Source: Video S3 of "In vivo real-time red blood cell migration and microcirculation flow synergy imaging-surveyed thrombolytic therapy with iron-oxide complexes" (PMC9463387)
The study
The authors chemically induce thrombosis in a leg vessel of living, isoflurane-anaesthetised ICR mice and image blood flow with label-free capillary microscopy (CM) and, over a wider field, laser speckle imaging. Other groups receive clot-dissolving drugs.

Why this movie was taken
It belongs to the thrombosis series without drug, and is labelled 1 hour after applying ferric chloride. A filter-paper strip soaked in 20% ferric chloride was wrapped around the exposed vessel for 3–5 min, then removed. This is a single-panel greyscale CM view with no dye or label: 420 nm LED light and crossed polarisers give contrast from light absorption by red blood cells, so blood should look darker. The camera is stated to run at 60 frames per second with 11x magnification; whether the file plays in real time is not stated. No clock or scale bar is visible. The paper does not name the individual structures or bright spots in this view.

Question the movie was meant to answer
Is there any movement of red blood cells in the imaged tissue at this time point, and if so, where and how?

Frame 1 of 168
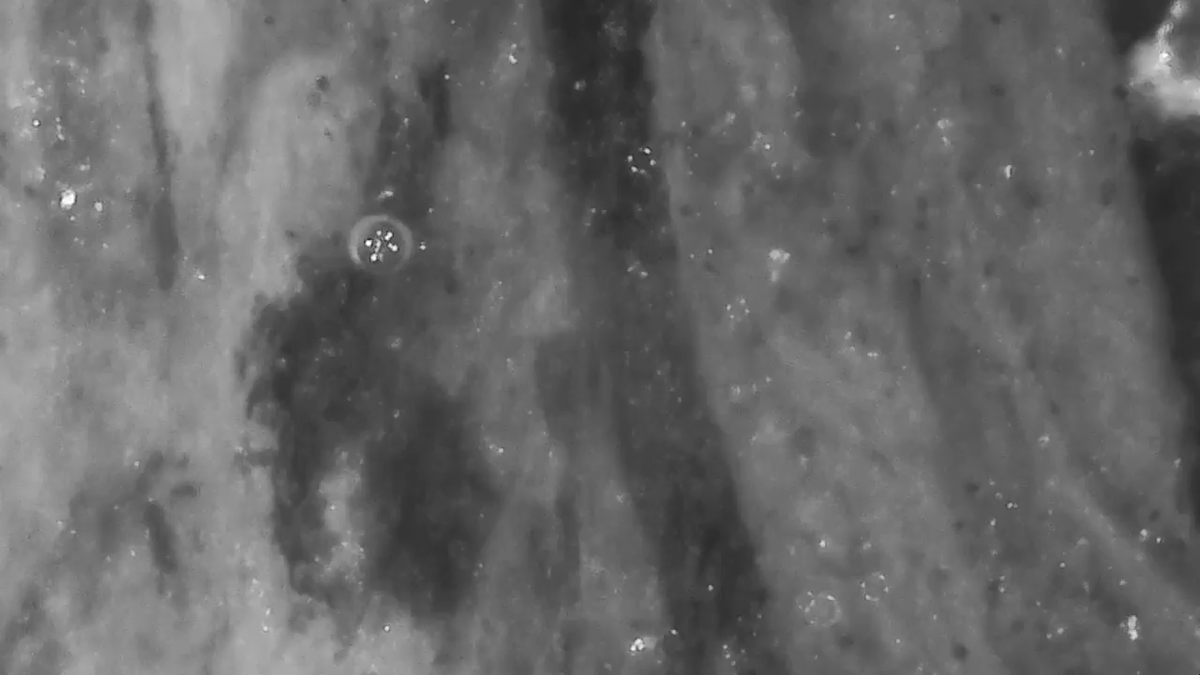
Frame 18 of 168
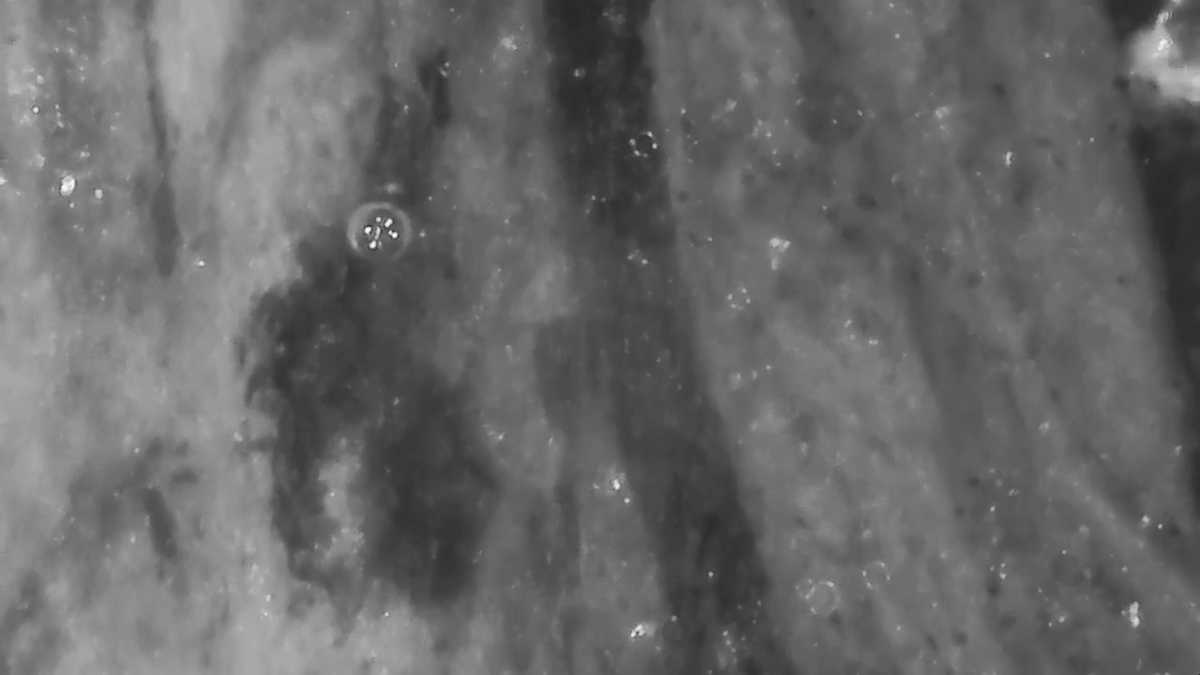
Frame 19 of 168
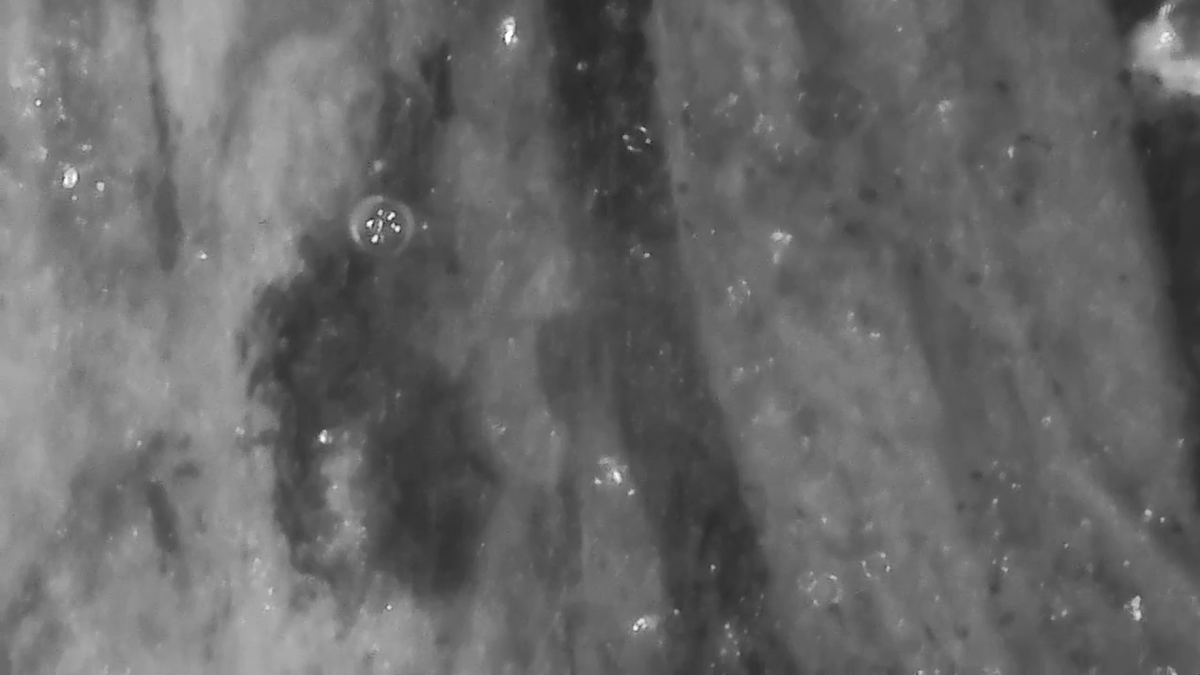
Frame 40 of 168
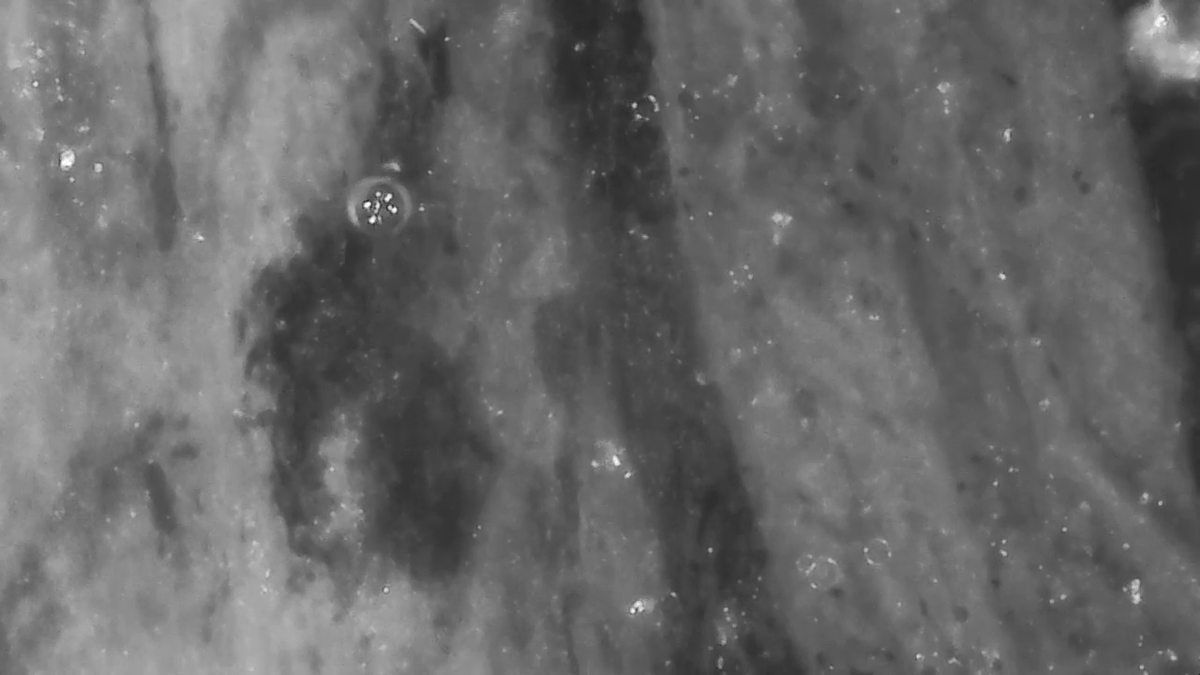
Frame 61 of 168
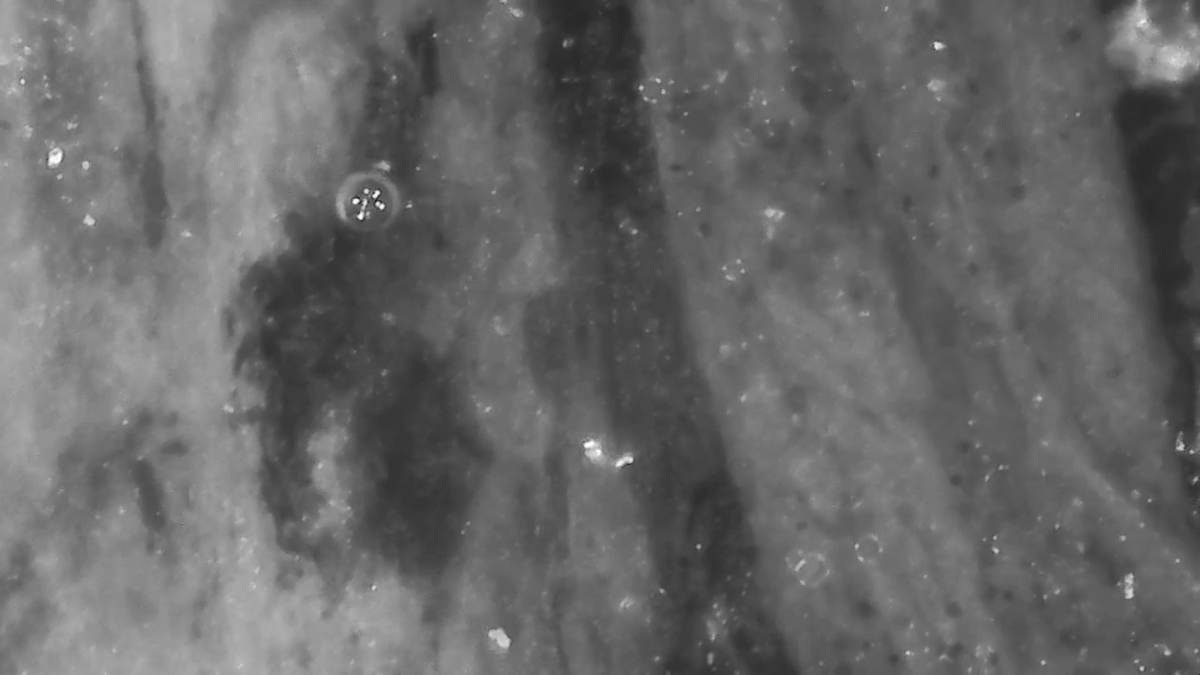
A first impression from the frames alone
The moving dark bodies may be too large to be single red cells. Seen: each dark body is about an eighth of the main band's width. Established: a mouse red cell is about 6 micrometres across. Inference: if the bodies are single red cells, the band is only about 50 micrometres wide, small for a vessel that can be exposed and wrapped in filter paper. If the band is a main leg vessel a few hundred micrometres wide, the bodies are several red-cell diameters across and would be clumps, defocused cells or debris. Both identities cannot easily hold at one scale, and this decides whether the movie can be read as single-cell migration.

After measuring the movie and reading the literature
Drifting dark bodies match single red-cell size
No stage micrometer exists, but at the microscope's stated pixel size 148 of 163 measured dark bodies are no wider than one mouse red cell, so they look like ordinary single cells beside a vessel only roughly 35–50 micrometres wide.

Are the dark bodies drifting over this mouse leg tissue too large to be single red cells? The decisive test, a stage micrometer or a stained smear, cannot be run here, so sizes in micrometres depend on the paper's stated optics, and red-cell identity is inferred.

The first reader's proportion is right. With tissue motion removed, 163 bodies in nine frames had a median width of 11.5 px at half depth, like discs of 13–15 px. The main band is about 102 px wide, with 16 of 20 profiles between 92 and 113 px. The bodies show in raw frames, and shared fixed marks are almost absent. Clear movement relative to tissue was seen in 19 of 127 tracks.

The reader argued that either the bodies are single cells and the band is about 50 µm, or the band is a main vessel and the bodies are clumps. That logic holds; the evidence favours the first. Stated pixels of 6 µm at 11x over 744 pixels allow at most 0.34 µm per movie px, if the file shows the full width or a crop. Then 148 of 163 bodies are at or below 6 µm. Because the first fits excluded large objects, I counted again without that limit: 2 of 211 objects exceeded 24 px and none 36 px, while 63 of 64 artificial 30 px discs were recovered.

The movie before ferric chloride gives rough rulers: similar bodies, one capillary-like line of 11–19 px and fat-like cells of about 85–150 px by eye. All are plausible at 0.34–0.46 µm per px; a 200–300 µm band would make them implausibly large.

Some measurements go against a simple picture. At 2 h only 9 of 21 bodies are within 6 µm. At 0.46 µm per px, 29 of 163 exceed 7.5 µm. Nine of 163 are strongly elongated, and integrated darkness rises with size, so some doublets or smear are likely. Defocus explains size well before injury (15 bodies) but only weakly here.

The band is therefore probably a small vessel, not the femoral or saphenous vessel the Methods describe; normal femoral calibre is established knowledge, not tested. Similar bodies existed before injury, so part of the '1 h red-cell migration' that the paper ascribes to vascular regulation may be shed cells outside vessels. Flow inside the band and the cause of drift are untested. The paper labels single red cells with scale bars but does not size these bodies or the band. The oversize claim does not hold at the stated scale.

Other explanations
Most bodies are multi-cell clumps or debris beside a 200–300 µm vessel (about 4%): needs 2–3 µm/px, hence a 2.4–3.6 mm field against 0.41 mm from stated optics, a capillary-like line of at least 22 µm and fat-like cells of 170–450 µm. Only a grossly misreported magnification would rescue it; not testable without a micrometer.
A minority are doublets or small clumps (about 50% that some exist): 9 of 163 elongated twofold, 2 of 211 above 24 px, integrated darkness rising with size. Motion and compression smear can give the same.
Defocus alone explains the size (about 5%): contributes in S1 (-0.64), weak in main (-0.2); not needed, since the deepest, sharpest bodies are also at or below red-cell size.
Other cells or iron precipitate (about 10%): not excluded by any stain. Bodies exist before FeCl3, which argues against iron; leukocytes absorb weakly at 420 nm (established knowledge).
Artefact (under 2%): fixed marks barely correlate between movies (0.03–0.07; 2 shared bright spots, 0 dark) and bodies are visible in raw frames.

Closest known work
Nearest, opened: PMC9463387 (source). Same: similar dark bodies called single RBCs, and the optics that set the scale. Different: it does not size these free bodies or the band, and ascribes 1 h movement to vascular regulation. Left as new: only the count of body sizes and the caution on band width and location. PMC6858366 (opened, passages): ultrasound of mouse femoral artery; passages gave no absolute calibre, so it does not test the band. Seen in search only: PMC12765483 (handheld dark-field capillary microscopy), PMC4116643 (mouse carotid FeCl3 model).

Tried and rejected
Sensor fixed pattern as a ruler: peaks look like video block or resampling frequencies, not camera pixels. First fitting run gave no output; replaced by a check. Tracking in S1 frames 24–34 gave 0 tracks although bodies are visible: failed its positive control, not used; S1 frames 80–97 gave 3 of 32 tracks above 10 px, S4 1 of 17, too few to claim drift there. My fits excluded large objects by design, so a check repeated the census without that limit. Searches for mouse femoral calibre and adipocyte size gave no usable value.

